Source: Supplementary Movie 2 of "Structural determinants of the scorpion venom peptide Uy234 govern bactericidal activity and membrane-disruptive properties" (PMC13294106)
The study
The authors examine Uy234, an 18-residue peptide from the venom of the scorpion Urodacus yaschenkoi, and two altered versions (P9A mutant Uy234-A and non-amidated Uy234-C), testing them on bacteria and on artificial lipid membranes.

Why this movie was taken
It is one of a pair comparing Uy234 with Uy234-A on single vesicles; the label in the frames and the caption identify this one as Uy234. No cells are present. A giant unilamellar vesicle (GUV) of the lipid DOPC, about 25 µm in diameter, is held by a micropipette with slight suction (membrane tension about 1 mN/m) and peptide is injected nearby. The caption gives 1 µM; the methods mention 10 µM local concentration for GUV tests. Single-panel phase contrast, no fluorescent marker. GUVs are made in sucrose and diluted into glucose, so contrast between inside and outside reflects the different solutions. No clock or scale bar is visible in the frames provided; frame interval and injection time are not stated.

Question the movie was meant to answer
What effect, if any, does Uy234 have on the vesicle and its membrane?

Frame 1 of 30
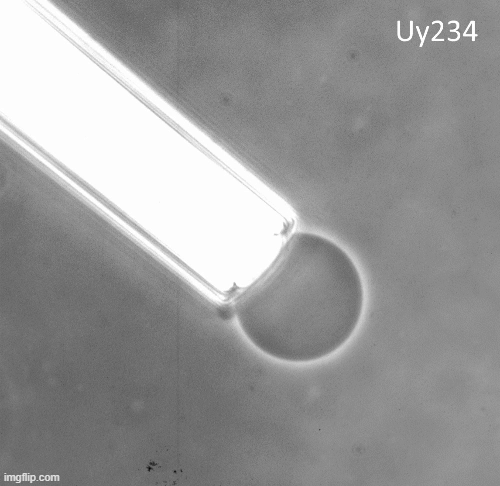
The system is a single closed bilayer of DOPC, a zwitterionic lipid with no net charge, enclosing sucrose in a glucose bath. With no proteins, wall or metabolism, the membrane can resist only through lipid cohesion: hydrophobic packing keeps the sheet sealed and nearly impermeable to sugars, and any hole costs edge energy, so small ones tend to close. Suction pulls the sheet taut at about 1 mN/m, which from other work is several-fold below the tension that usually ruptures pure DOPC quickly.

Uy234 probably behaves like related short scorpion-venom peptides, which fold into amphipathic helices on lipid. Peptide wedging between headgroups should expand the membrane area and let more of it be drawn into the pipette; pores should let the sugars mix and the contrast fade; a hole that tension keeps open should destroy the vesicle.

For now the barrier is intact. The vesicle seals against the pipette mouth and bulges out as a smooth, round cap without folds or visible fluctuations, as a taut membrane should, and its darker interior with a sharp phase halo shows that the sucrose is still retained. Glare hides any membrane drawn inside the pipette. Whether peptide has already arrived cannot be told from this frame.

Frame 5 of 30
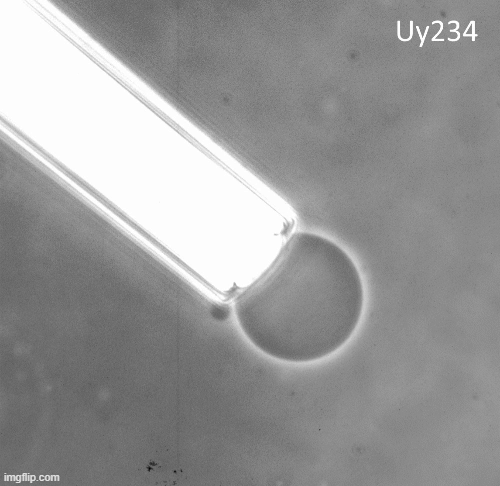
The membrane is still holding: the vesicle keeps the same smooth, taut outline at the pipette mouth, its interior stays as dark, and its halo as sharp. Over this interval there is therefore no detectable leakage of sucrose, and no area change large enough to shrink the exposed cap. A few short-lived or very small pores could still go unnoticed, since they would exchange too little sugar to alter phase contrast.

The surrounding solution, by contrast, is moving. Out-of-focus particles drift steadily past the stationary vesicle, and a small dark body beside the pipette rim, possibly a small sucrose-filled vesicle, shifts the same way. This flow may come from the peptide injection, but general bath drift would look the same, so it does not prove that Uy234 has arrived. If peptide is already binding, it has probably not reached the surface density needed to destabilise the bilayer visibly.

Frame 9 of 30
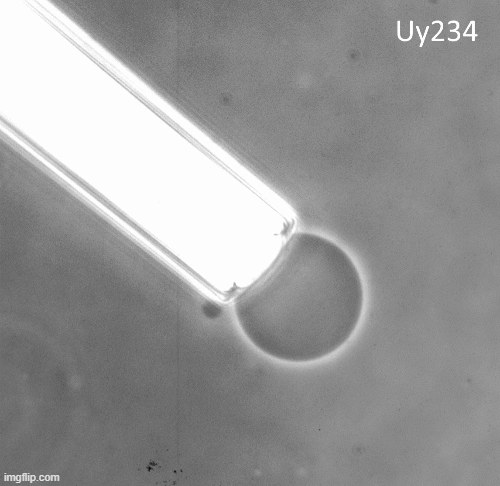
The bilayer is still an intact, sealed barrier: the vesicle's outline, dark interior and halo are unchanged, so there is again no detectable sucrose loss or shrinkage of the exposed cap. The membrane still bears the suction without any visible hole opening.

The bath keeps flowing past the vesicle and back along the pipette, at a steady pace with no sudden surge that would mark an injection. The small dark body beside the rim creeps the same way but more slowly than the free particles, probably because fluid is slowed near the glass. If Uy234 is in this stream, fresh peptide is being carried to the surface continuously. The unchanged vesicle then suggests binding is still below a disruptive threshold, as known for many helical membrane-active peptides. A delay in arrival would look identical, so this quiet period cannot yet be read as resistance.

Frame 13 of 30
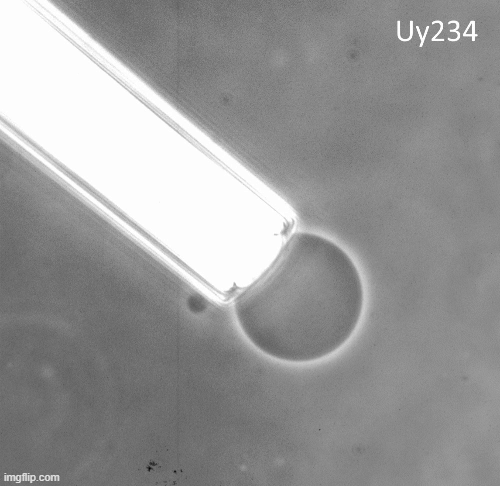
The DOPC bilayer still holds its sucrose and bears the suction: the exposed cap keeps its size, dark interior and sharp halo, so no lasting pore or visible leak has developed.

An unchanged cap does not exclude early peptide binding. In pipette experiments on other membrane-active peptides, insertion between headgroups typically expands the area by a few percent, and at constant volume nearly all of that excess appears as a longer membrane tongue inside the pipette, while the outer radius barely changes. Glare hides that tongue here, so Uy234 could be accumulating in the outer leaflet unseen, or might not have arrived.

Most free particles keep their pace, but the bath is not one uniform stream. A strongly defocused, ringed body to the side of the pipette moves the opposite way, so fluid at another depth probably flows counter to the rest, and peptide delivery cannot be judged from one layer. The small dark body has drifted clear of the rim along the outside of the glass and now looks rounder, which fits a small sucrose-filled vesicle. If so, it too remains intact, though its exposure to peptide is unknown.

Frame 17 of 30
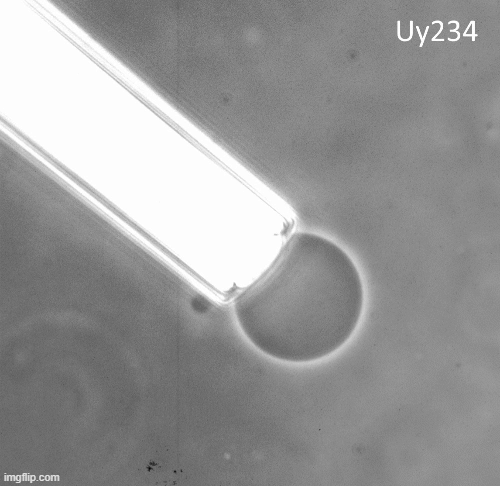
The DOPC vesicle remains sealed and under suction: its exposed cap, dark sucrose-filled interior and halo are unchanged, so any Uy234 binding still causes no visible leak or loss of cohesion.

The one new event is beside the pipette. The small dark body, possibly a vesicle, crept slowly away from the rim for most of the interval, then jumped about 2 µm back toward it in the latest frame and now lies partly against the glass. Most free particles did not reverse, but the large defocused body continues in the direction of this jump, so fluid at another depth already runs that way. The small body may have slipped into such a counter-current, although its jump is longer than the defocused body's own step. A brief eddy, inflow at the rim, or recoil of a thin lipid tether too fine to see could also move it. A disturbance originating at the held vesicle is conceivable, but its steady outline gives no support for that. The reversal therefore cannot yet be taken as a peptide effect.

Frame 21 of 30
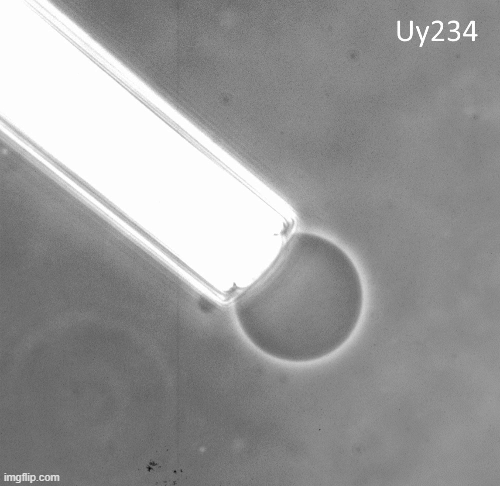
The DOPC bilayer still holds under suction. The exposed cap keeps its radius, dark interior and halo, so sucrose remains inside and no lasting hole has opened. If Uy234 is binding, it is still in a phase that costs the membrane neither its seal nor its visible shape. Extra area drawn into the pipette would remain hidden by glare.

Beside the rim, the small dark body did not rejoin the main bath drift after its jump. It crept slowly on toward the pipette mouth, against most free particles, and is now partly hidden by the glass. This weakens the idea of a single brief eddy. The large defocused body keeps moving the same way as the small one, so a counter-current at another depth, slowed near the glass, is enough to explain the creep. Weak inflow through an imperfect seal at the rim or a fine lipid tether shortening slowly remain possible, but neither can be seen. All three could occur without peptide, so the movement does not show that Uy234 is acting.

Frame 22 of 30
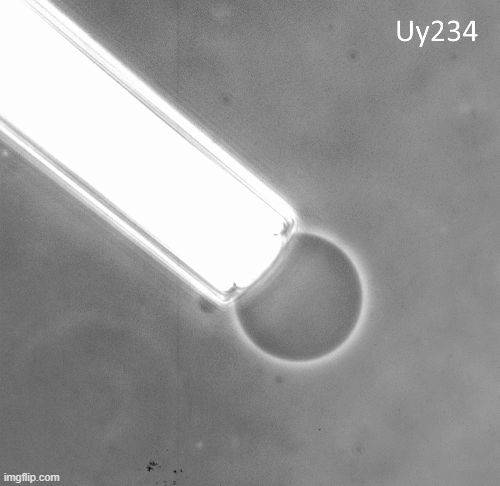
The DOPC vesicle did not visibly change over this single frame step. The bilayer still bears the suction and keeps its sucrose, with the same cap radius, dark interior and continuous halo. Loss of a taut vesicle through a hole that keeps growing is typically fast in other pipette work, and nothing of that kind has begun here. One step is too short to rule out slow leakage, and Uy234 binding that only lengthens the hidden tongue in the pipette would still go unseen.

Free particles, including one just beyond the vesicle's far side, continue their slow drift, so the bath keeps bringing solution past the membrane, whether or not it carries peptide yet. The small dark body stays at the rim, and any further shift is too small to separate from frame-to-frame flicker. It therefore adds nothing to the choice between a counter-current, weak inflow and a lipid tether.

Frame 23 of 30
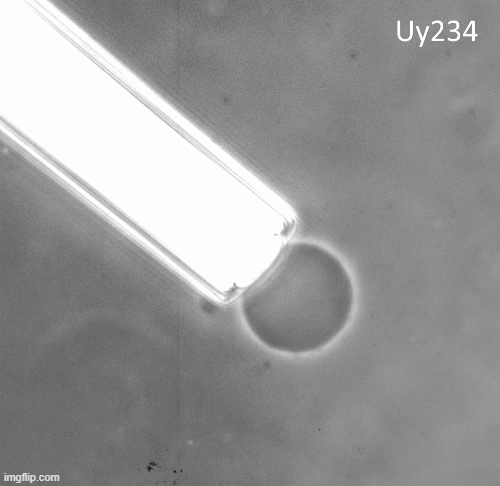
The DOPC vesicle has begun to fail. Its exposed cap loses roughly a seventh of its diameter in one frame step after a long steady period, so membrane is being pulled into the pipette. Peptide wedging alone would add only a few percent of area and could hardly shrink the cap this much at constant volume. Most likely a pore has opened, letting the contents flow out while suction draws in the slackened sheet. The cap is still nearly round, but its smooth edge has become slightly scalloped and its halo weaker and patchy all around. That fits a membrane that has lost its even tension, or is shedding lipid, or is simply moving during the exposure.

The interior stays nearly as dark, which fits bulk outflow of sucrose solution rather than slow exchange with glucose. No single gap in the halo stands out clearly enough to be called the pore. A nearby particle shifts toward the retreating membrane faster than more distant particles drift, as if bath fluid were filling the vacated space. The sudden onset fits Uy234 reaching a threshold, but tension-driven rupture without peptide cannot be excluded here.

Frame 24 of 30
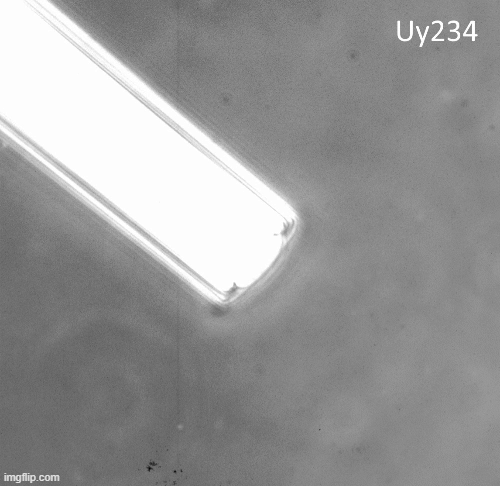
The DOPC vesicle has collapsed: within one frame step of its first shrinkage, the whole exposed cap, its halo and its dark sucrose interior are gone from the pipette mouth. No membrane remnant or detached vesicle is visible in the bath, so the bilayer was most likely sucked into the pipette, where glare hides it. A sphere wider than the mouth could not slip in whole without losing volume or gaining much area, so this supports the earlier inference of a pore. Suction probably kept the hole open and growing while the contents emptied, though the hole itself was not resolved.

The bath flow surges in the same step: free particles on both sides of the pipette move about two to three times as far as before. The small dark body moves around the rim toward the mouth. Both fit an unplugged pipette drawing in fluid, although the distant particles run back along the pipette rather than converging on its mouth, so a change in applied pressure or injection flow is also possible and could even have helped the rupture.

The long stable phase followed by abrupt failure fits Uy234 accumulating until it weakens lipid cohesion; pure DOPC usually withstands about 1 mN/m. Chance rupture remains possible in a single vesicle without a control.

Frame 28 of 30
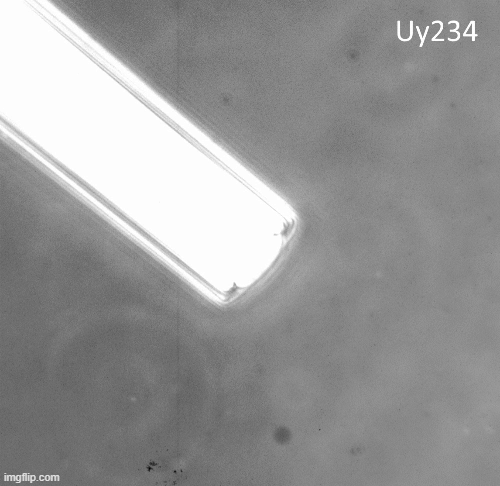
The DOPC vesicle does not recover. No membrane cap, fragment or resealed smaller vesicle reappears at the mouth, so the collapse was complete as far as the exposed membrane shows. Whether lipid survives as small vesicles or sheets inside the pipette stays hidden by glare.

The bath flow stays about twice as fast as before the rupture, while the large defocused body's opposite drift slows, so the whole bath has gained a component running back along the pipette. The open pipette probably draws in fluid, but a lasting change in applied pressure or injection flow would look similar. The small dark body at the rim fades within a step or two and is gone, most likely sucked into the mouth, although bursting or leaving focus would look similar. A second round dark body, probably another sucrose-filled vesicle, enters and heads faster and more directly toward the mouth than the free particles, which fits inflow but could also reflect flow at another depth.

That newcomer still looks closed and retains its contrast. Its lipid tension and peptide exposure are unknown, so its survival does not argue against Uy234 having weakened the held bilayer, where suction would help any pore grow.

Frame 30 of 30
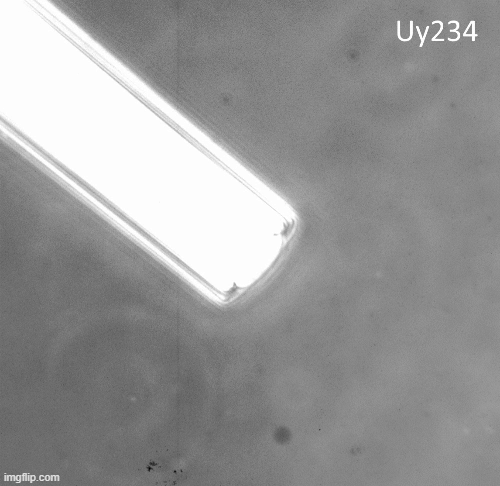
The DOPC vesicle stays lost: no membrane cap or resealed vesicle reappears at the open mouth, and nothing else visibly changes. The round dark body that had been approaching, and every free particle that had drifted through the movie, now hold the same positions together. A real stop in both bath drift and pipette inflow is unlikely to be so complete, so these last frames are probably one held image. They therefore add no independent evidence about recovery, continued inflow or the newcomer's stability.

Taken together, the movie shows a bilayer that kept its seal under suction for most of the record, then collapsed within about two frame steps without gradual loss of contrast. This fits Uy234 reaching a surface density that lowers the cost of opening a pore, which tension then enlarges. The pore type is unresolved, and attributing the rupture to Uy234 needs injection timing, repeats and peptide-free vesicles at the same tension; the Uy234-A movie would test sequence dependence.

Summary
A DOPC vesicle is a closed lipid sheet that keeps its sucrose only through hydrophobic cohesion. Holes cost edge energy, so small ones tend to close unless tension outweighs that cost. Here suction supplied a steady tension of about 1 mN/m, while bath flow could bring Uy234 to the outer leaflet. No clock is given, so times are frame numbers.

From frames 1 to 22 the bilayer held: the exposed cap kept its size, dark interior and halo, so no lasting leak developed. Peptide insertion that merely lengthened the membrane tongue inside the pipette would have been hidden by glare. At frame 23 the cap lost about a seventh of its diameter while staying nearly round and dark, with a slightly scalloped edge and a patchy halo, most likely because a pore let the contents flow out. By frame 24 no vesicle remained at the mouth, the membrane had probably been sucked inside, and the bath flow rose at least twofold. The vesicle did not return; the frames from 28 to 30 are one held image.

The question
The movie answers partly. With Uy234 applied, according to the label and caption, the vesicle stayed sealed through frame 22, shrank at frame 23 and was gone at frame 24. Its interior stayed dark until the end, so the visible effect is abrupt rupture under tension, without detectable gradual leakage. This fits Uy234 accumulating until it makes pore opening easier, since pure DOPC usually withstands this tension (critical tension about 9 mN/m in electroporation work, PMC9040846).

The companion movies point the same way. With Uy234-A, a cap of the same size keeps its radius through all 25 frames. With Uy234, some free DOPC vesicles vanish between frames and others fade while staying round, so neither lysis nor leakage needs a pipette.

The movie does not prove that Uy234 caused the rupture, or show the pore type or any earlier area expansion. It is one vesicle, with unknown injection time, uncertain dose (1 or 10 µM), no peptide-free control, and no stated frame interval to match it to the Uy234-A movie.

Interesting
First, the bilayer failed without visible warning. Uy234 may have to reach a threshold density, or a rare pore may have nucleated by chance; late peptide arrival would look similar. I am moderately sure the failure was abrupt, but unsure why. Labelled peptide, a lipid dye showing the hidden tongue, and rupture-time distributions across doses and tensions would separate these.

Second, shrinkage at frame 23 came with a dark interior and an edge that lost its smoothness all around. This suggests bulk outflow and a membrane no longer evenly taut. Confidence is moderate for outflow and low for where the pore lies, since no one gap stands out. High-speed imaging with a lipid dye and differently sized fluorescent sugars would test it.

Third, the bath was layered and changed at the collapse. A defocused body moved against the main drift, and the small body beside the rim jumped the same way at frame 17 and crept toward the mouth, so a counter-current may explain it as well as seal leakage or a tether. The faster flow from frame 24 fits an unplugged mouth, but a pressure change that helped cause the rupture cannot be excluded. Tracer beads, a suction-pressure record and peptide-free runs would distinguish them.

